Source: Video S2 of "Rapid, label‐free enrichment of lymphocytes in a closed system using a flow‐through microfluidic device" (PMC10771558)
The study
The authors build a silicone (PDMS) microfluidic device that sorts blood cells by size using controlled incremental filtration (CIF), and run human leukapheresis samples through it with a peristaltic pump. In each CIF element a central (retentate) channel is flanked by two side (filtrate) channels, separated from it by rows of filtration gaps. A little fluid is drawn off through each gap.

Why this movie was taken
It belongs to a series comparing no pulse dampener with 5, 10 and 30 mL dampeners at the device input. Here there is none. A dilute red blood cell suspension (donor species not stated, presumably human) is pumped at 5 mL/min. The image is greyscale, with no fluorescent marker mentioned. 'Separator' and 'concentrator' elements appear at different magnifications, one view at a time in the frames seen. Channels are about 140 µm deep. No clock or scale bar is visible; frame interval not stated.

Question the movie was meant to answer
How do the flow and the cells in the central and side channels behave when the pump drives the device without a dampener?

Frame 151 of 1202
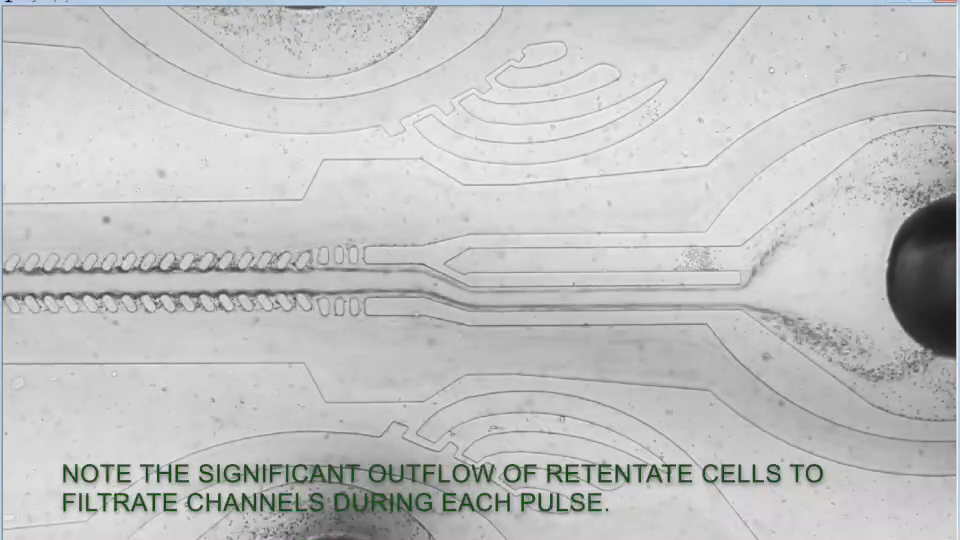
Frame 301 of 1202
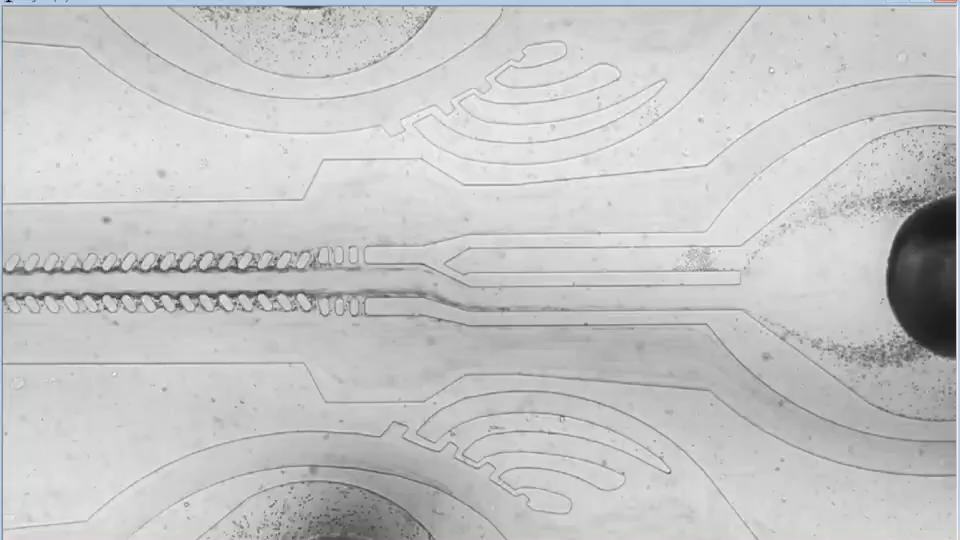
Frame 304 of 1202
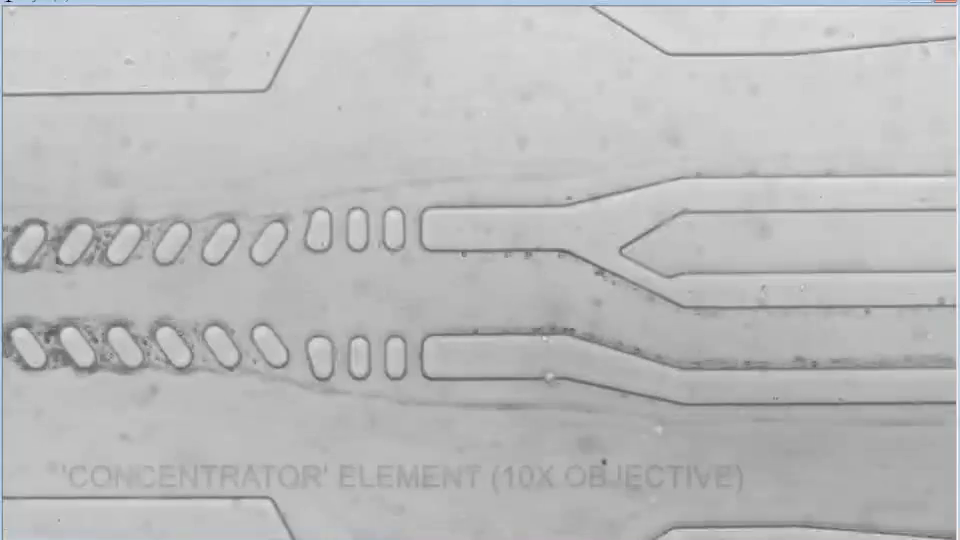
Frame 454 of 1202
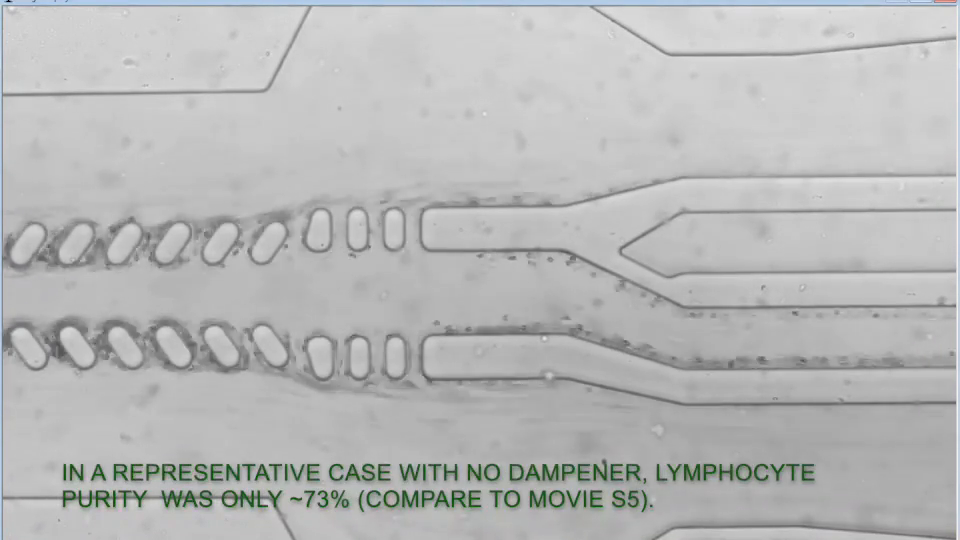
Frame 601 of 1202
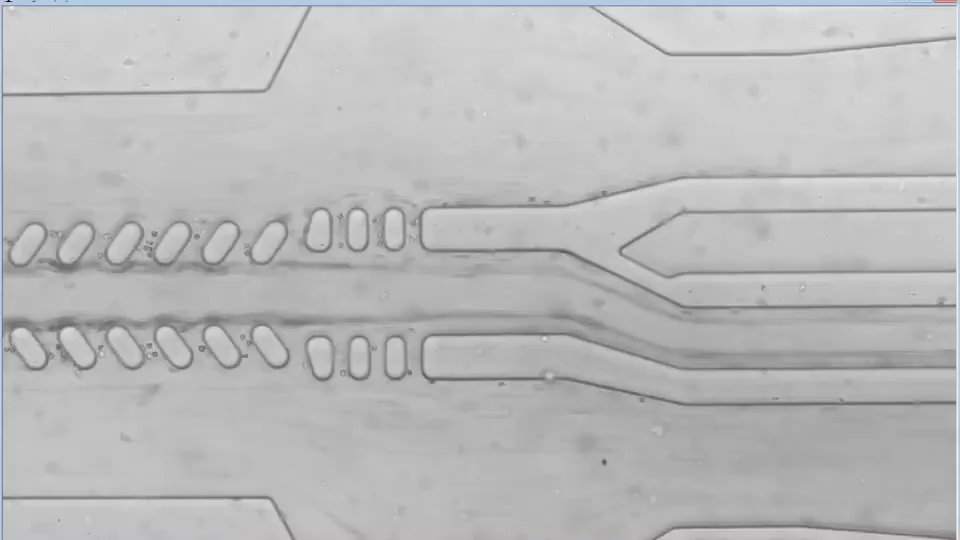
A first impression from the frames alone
Band loss empties the downstream gaps first, and a boundary then moves back along the post row. The notes treat each leak as both bands swinging into the gaps together. Folding the low-magnification frames on the 31-frame rhythm gives a spatial sequence. At 138 the last slanted gaps are dark with cells. At 172 they are clear while gaps farther upstream are packed. At 206 the packed zone reaches farther downstream, and by 301 and 241 the bands and crowded gaps again reach the end. The closer view agrees: 454 is crowded through most gaps, 549 only in the first few, and 583 farther along again. Inference: during a pulse, upstream gaps withdraw enough fluid to use up the whole cell layer before the array ends, so the boundary position may act as a built-in gauge of the instantaneous fluid split. The folding combines different cycles and assumes a constant period.

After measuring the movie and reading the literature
Pump pulses strip cell layers from outlet upstream
In all 10 pump cycles of one undampened recording, the red-cell layers beside the two post rows ran out before the end of the rows, and the run-out point moved about four to six posts upstream and back, while cells in the central outlet appeared to slow.

The tests that would settle the cause, pressure and flow at the outlets and tracked cell velocity, could not be run. What follows separates the pattern, which is seen, from its cause, which is inferred.

The device draws a little fluid through each gap in two rows of posts. In steady running, red cells form a dark layer along each row and leave by the central outlet. Without a dampener, do the gaps lose this layer together or in order?

In order. Within single cycles the last gaps darken (139, 169), clear while packed gaps lie upstream (142, 172), then refill toward the outlet (145-148, 175-178). The layers ended early in 10 of 10 cycles on both rows, withdrawing about four to six posts; the retreat was caught in 8 of 10 cycles, and in the other two the sampling showed none. Loss on the lower row was partial. Two examined cycles at higher magnification agree. None of three dampened movies lost the layer. All this is one recording, apparently of one device.

The reader's account, that earlier gaps use up the layer, fits best. A larger share drawn aside was not measured: filtrate away from the leaking line barely changed.

Cells in the central outlet also turned from streaks to dots, 13 to 5 pixels over nine events. This suggests that outflow slowed, but the events were chosen by that texture and a thinning layer could contribute. The cells still moved forward in 8 of 9 events, so reversal is not shown in the concentrator. In the separator, sharp cells appeared in 10 of 92 frames, and two frames show cells streaked across the channel toward the gaps. I read those as brief stagnation, perhaps backflow; direction was not tracked and automatic detection failed. A dip at roller release with an elastic outlet line is plausible, but a surge is not excluded.

With 5 and 10 mL dampeners, sharp cells still filled the separator outlet channel in 3 of 138 and 2 of 92 frames, against 0 of 92 with 30 mL.

The paper's caption already reports outflow at each pulse and the cure, and describes cells trapped in gap eddies, which may explain why crowded gaps fade slowly. I opened Figure 2 and the supplement text, not the supplement's pictures. That pulsation harms separators is known, and so is control by the fraction drawn per gap. What remains new is the ordered, returning boundary: a new case of a known kind. Its use as a gauge is untested.

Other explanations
1. Simultaneous swing into all gaps: against it, single-cycle frames and tracking. Under 3%.
2. Folding or aliasing artefact: against it, the order is seen in consecutive frames of one cycle. Under 2%.
3. Surge at the pressure peak. A simple low-inertia rigid network would keep the split constant, and the streaks shorten rather than lengthen (with its circularity). But inertia and outlet elasticity could divert a surge, and pressure was not recorded. About 30% as the trigger.
4. Cleared parcel carried downstream: cannot give the upstream retreat, but probably shapes the return. About 7% as main cause.
5. Wall flexing or focus: clean edges moved by hundredths of a pixel (y = 211: at most 0.005 px), and brightness dipped by 0.2 grey levels in phase. Edges beside cells shifted by up to 0.4 px (y = 333, 367) but are confounded by the cells. About 3%.
6. Rounder outlet cells only because the layer thins: not excluded in the concentrator; less able to explain sharp cells across the separator channel. About 20% for the texture change alone.
7. Crowded gaps are cells held in gap eddies: the paper describes such trapping; probably explains the slow fade, not the boundary.

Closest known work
Nearest: PMC10771558 (opened): the same movie; reports leakage at each pulse and its removal by dampeners. Left as new: the order along the gaps, the upstream-and-back boundary, and slowed outlet cells.
PMC9376077 (opened, passages): same principle; the fraction drawn per gap sets the cutoff and many gaps set the flow ratio; nothing on pulsation returned.
PMC5075940 (opened, passages): steady, pressure-driven CIF.
PMC11850925 (opened, keyword passages): microfluidic leukapheresis in rats; nothing on pump pulsation returned.
PMC8470376 (opened, passages): spiral separator; peristaltic pulsation spoils focusing, dampers cure it, outlet flow sets separation; different geometry, no gap rows.
PMC2653636 (search abstract only): laminar interface shifted by flow rates.
Eight searches, open literature only; absence of a match is weak evidence.

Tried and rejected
Fixed-threshold boundary found nothing even where loss is visible; replaced by 60% of each bin's median. Cross-correlation of outlet cells gave shifts from -116 to +89 px: no velocity. Automatic cross-streak detection flagged many ordinary frames because of fixed posts, so it does not support the stagnation reading. Filtrate streak length rose near the leaking line but little elsewhere: faster side flow not claimed. Separator 4X texture had only a weak rhythm (17% of power at 30.75 frames). Wall motion gave no usable pressure sign. Phase per gap showed the sweep only weakly. An earlier draft said the gap six posts upstream went from 10 to 27; the right reading is five posts, 11 to 27.

